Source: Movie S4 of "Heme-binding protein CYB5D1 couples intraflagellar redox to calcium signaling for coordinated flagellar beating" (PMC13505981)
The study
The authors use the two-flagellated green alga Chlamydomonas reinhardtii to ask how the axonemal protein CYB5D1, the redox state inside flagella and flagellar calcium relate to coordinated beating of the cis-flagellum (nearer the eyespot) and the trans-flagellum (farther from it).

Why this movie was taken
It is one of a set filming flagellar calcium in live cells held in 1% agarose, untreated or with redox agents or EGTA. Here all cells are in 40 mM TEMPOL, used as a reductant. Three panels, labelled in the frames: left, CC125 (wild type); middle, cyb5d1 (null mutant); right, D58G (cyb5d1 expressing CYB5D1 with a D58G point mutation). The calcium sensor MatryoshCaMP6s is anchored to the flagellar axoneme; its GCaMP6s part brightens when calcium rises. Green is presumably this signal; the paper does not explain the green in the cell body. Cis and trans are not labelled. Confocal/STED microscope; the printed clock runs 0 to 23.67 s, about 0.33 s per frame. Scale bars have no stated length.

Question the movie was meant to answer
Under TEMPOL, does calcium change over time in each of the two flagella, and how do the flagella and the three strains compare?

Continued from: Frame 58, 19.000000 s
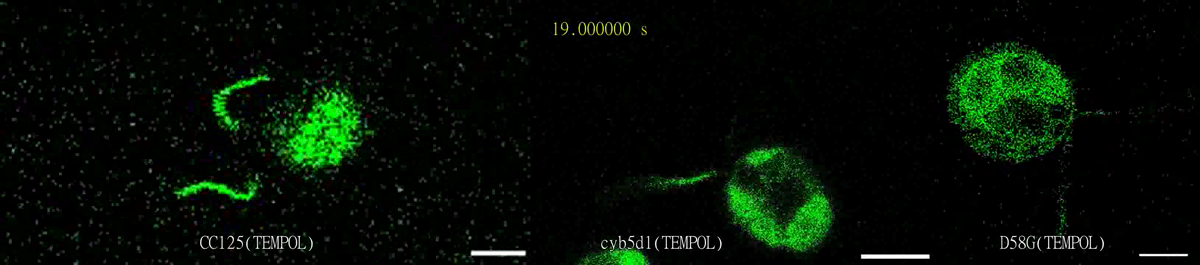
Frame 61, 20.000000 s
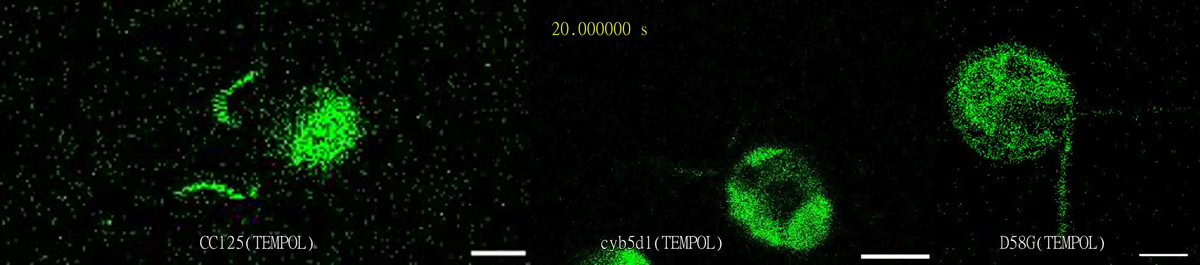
The D58G cell probably fires a one-sided calcium pulse, again showing that this mutation does not prevent strong flagellar signals. The partner flagellum carries only a weak signal away from the cell until 19.33 s, lights up along its middle and outer parts by 19.67 s, and by 20.0 s glows right to its base. Calcium probably enters farther out and spreads inward, as in cyb5d1, so the outward spread this same flagellum showed at 5.33 to 6.0 s is not a fixed feature of D58G. The flagellum keeps its line, though tilting into focus remains possible; the straight flagellum stays a faint thread.

The cyb5d1 flagellum swings to a new angle by 19.33 s as its sensor dims, then fades almost to background by 20.0 s. Movement again accompanies clearance, as at 9.33 s, without showing which causes which.

Both wild-type flagella stay bright until 19.67 s and thin modestly at 20.0 s. The second flagellum's bend toward the cell flattens by 19.67 s while still bright and is partly back at 20.0 s, so its shape truly changes.

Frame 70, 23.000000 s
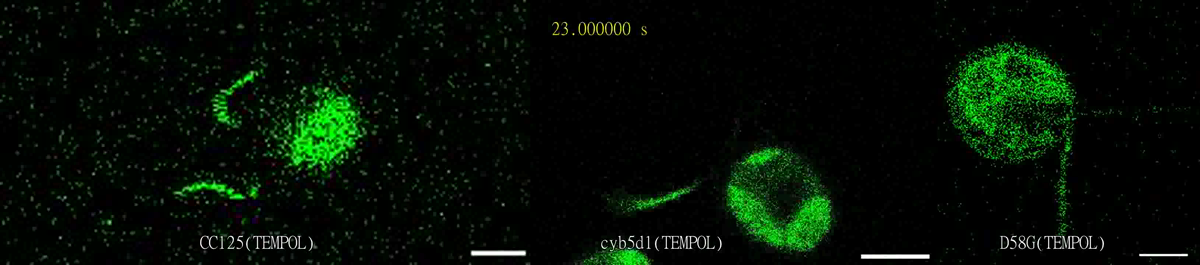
The cyb5d1 cell probably starts another one-sided calcium pulse after about two quiet seconds, so it can still signal late in the recording. The flagellum that pulsed at 18.33 s fades to background by about 21.0 s and stays there through 22.67 s. At 23.0 s its sensor lights up within a single frame, along the middle and outer parts but tapering to almost nothing beside the cell. This again fits channels opening away from the base, with calcium not yet spread inward. Scattered faint signal already lay close to this line at 22.67 s, and the cell body is unchanged, so calcium explains the flare better than refocusing of the whole cell, though tilting of the flagellum into focus remains possible. Its partner stays near background.

The wild-type and D58G panels have repeated their 20.0 s image ever since, even in background noise, so those recordings ended there; their unchanging brightness says nothing about sustained calcium, and the D58G pulse that began at 19.67 s cannot be followed further.

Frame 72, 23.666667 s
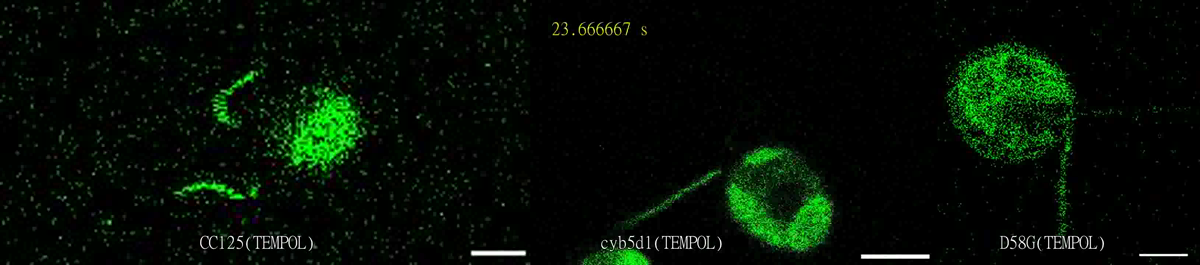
The cyb5d1 flagellum straightens and swings its outer part to a new angle while its probable calcium pulse reaches the base. By 23.33 s the stretch beside the cell, almost empty at 23.0 s, carries strong sensor signal as the bright middle weakens, which fits inward spread. However, the blurred outer part becomes a sharp line at the same time, so the flagellum may also have settled flat into focus, making the inward spread less certain than I suggested. It then holds that line and dims slightly by 23.67 s, probably the start of clearance. Its partner stays near background.

The wild-type and D58G panels still repeat one image and add nothing. Across the recording, calcium probably fluctuates in all three strains under TEMPOL: often in both flagella together in wild type, in one-sided pulses in cyb5d1, and mixed in D58G. With one cell per strain, unmarked cis and trans, and no untreated cells here, this cannot establish a strain difference or an effect of TEMPOL.

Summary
Chlamydomonas bends each flagellum by dynein-driven sliding of axonemal doublets, and calcium entering through flagellar channels tunes those motors. The axonemal sensor reported probable calcium changes in all three cells within seconds. In wild type, both flagella carried signal that rose and fell several-fold every few seconds. They diverged at times (1.67, 6.0, 10.33 s), rose together at 14.67–15.0 s, faded together by 18.0 s, then recovered two frames apart (hook 18.33, partner 19.0 s), while bending only slowly in agarose.

The cyb5d1 flagella stayed near background between one-sided pulses beginning at about 2.33, 7.33, 9.0, 11.67, 18.33 and 23.0 s. Most rose in under a second and cleared over one to two seconds. One flagellum fired five of the six; the other fired at 9.0 s and arched strongly at 10.67 s.

D58G was mixed: modest shared fluctuations, plus one-sided flares in the straight flagellum at 7.0 s and its partner at 19.67 s. From 15.33 s signal also rose about fourfold in the cell body beside its flagellar bases, spread along the cell edge, and was still subsiding at 18.0 s. The D58G and wild-type panels repeat one image from 20.0 s, so their later frames carry no information.

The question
The movie answers this partly. Calcium probably does change over time under TEMPOL in both flagella of each cell, and the two can change separately. The clearest cases are cyb5d1 at 2.33–4.33, 9.0 and 11.67–12.0 s, and D58G at 7.0 and 19.67–20.0 s. Wild-type flagella more often shared high signal (14.67–15.0, 19.0 s), though they matched only loosely over the recording; cyb5d1 signalled one side at a time and D58G lay between. In the untreated companion movie, one cyb5d1 flagellum also pulses about seven times in 20 s while holding its posture and its partner stays flat. One-sided pulsing therefore does not need TEMPOL, and refocusing is an unlikely cause of pulses of this kind. Cis and trans cannot be assigned. One cell per strain, possible differences in sensor amount and settings, and movement through focus prevent conclusions about strain differences or TEMPOL's effect.

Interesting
1. Several cyb5d1 pulses appear first away from the base and reach the cell later (2.33–2.67, 11.67–12.33, 18.33–18.67 s). Channels in the outer flagellum, such as CAV2, could admit the calcium. Confidence is moderate to low, because tilt could mimic spread, and because cyb5d1 flagella still pulse in the companion movie with TEMPOL and 1 mM EGTA, so the source of the calcium is not settled. Faster imaging, ratioed to the sensor's calcium-insensitive reference fluorophore, in a cav2 mutant would test this.

2. The D58G cell-body rise began at the flagellar bases about two frames after the straight flagellum brightened. In osmotically stressed cells, cytosolic calcium waves also start at the apex, while flagella and cytosol often signal independently (PMC5111745). Calcium may have passed from flagella to cell body, or entered both separately. Confidence is moderate that it is calcium, because the chloroplast signal hardly changed, and low on direction. Imaging a cytosolic sensor beside the axonemal one would test this. The cyb5d1 flagella often move as signal falls (9.33, 10.67, 19.33 s), but pulses without movement in the untreated movie show that a pulse need not bend a flagellum.

3. The two wild-type flagella often brightened within a few frames of each other, but not in a fixed order: the partner came first before 10.67 s, both rose at 14.67 s, and the hook led at 18.33 s. Membrane depolarisation or calcium at the bases could link them. Confidence is low from one cell. Cross-correlating the two signals in many cells, with the eyespot identified, would measure the coupling and show whether cis or trans leads.

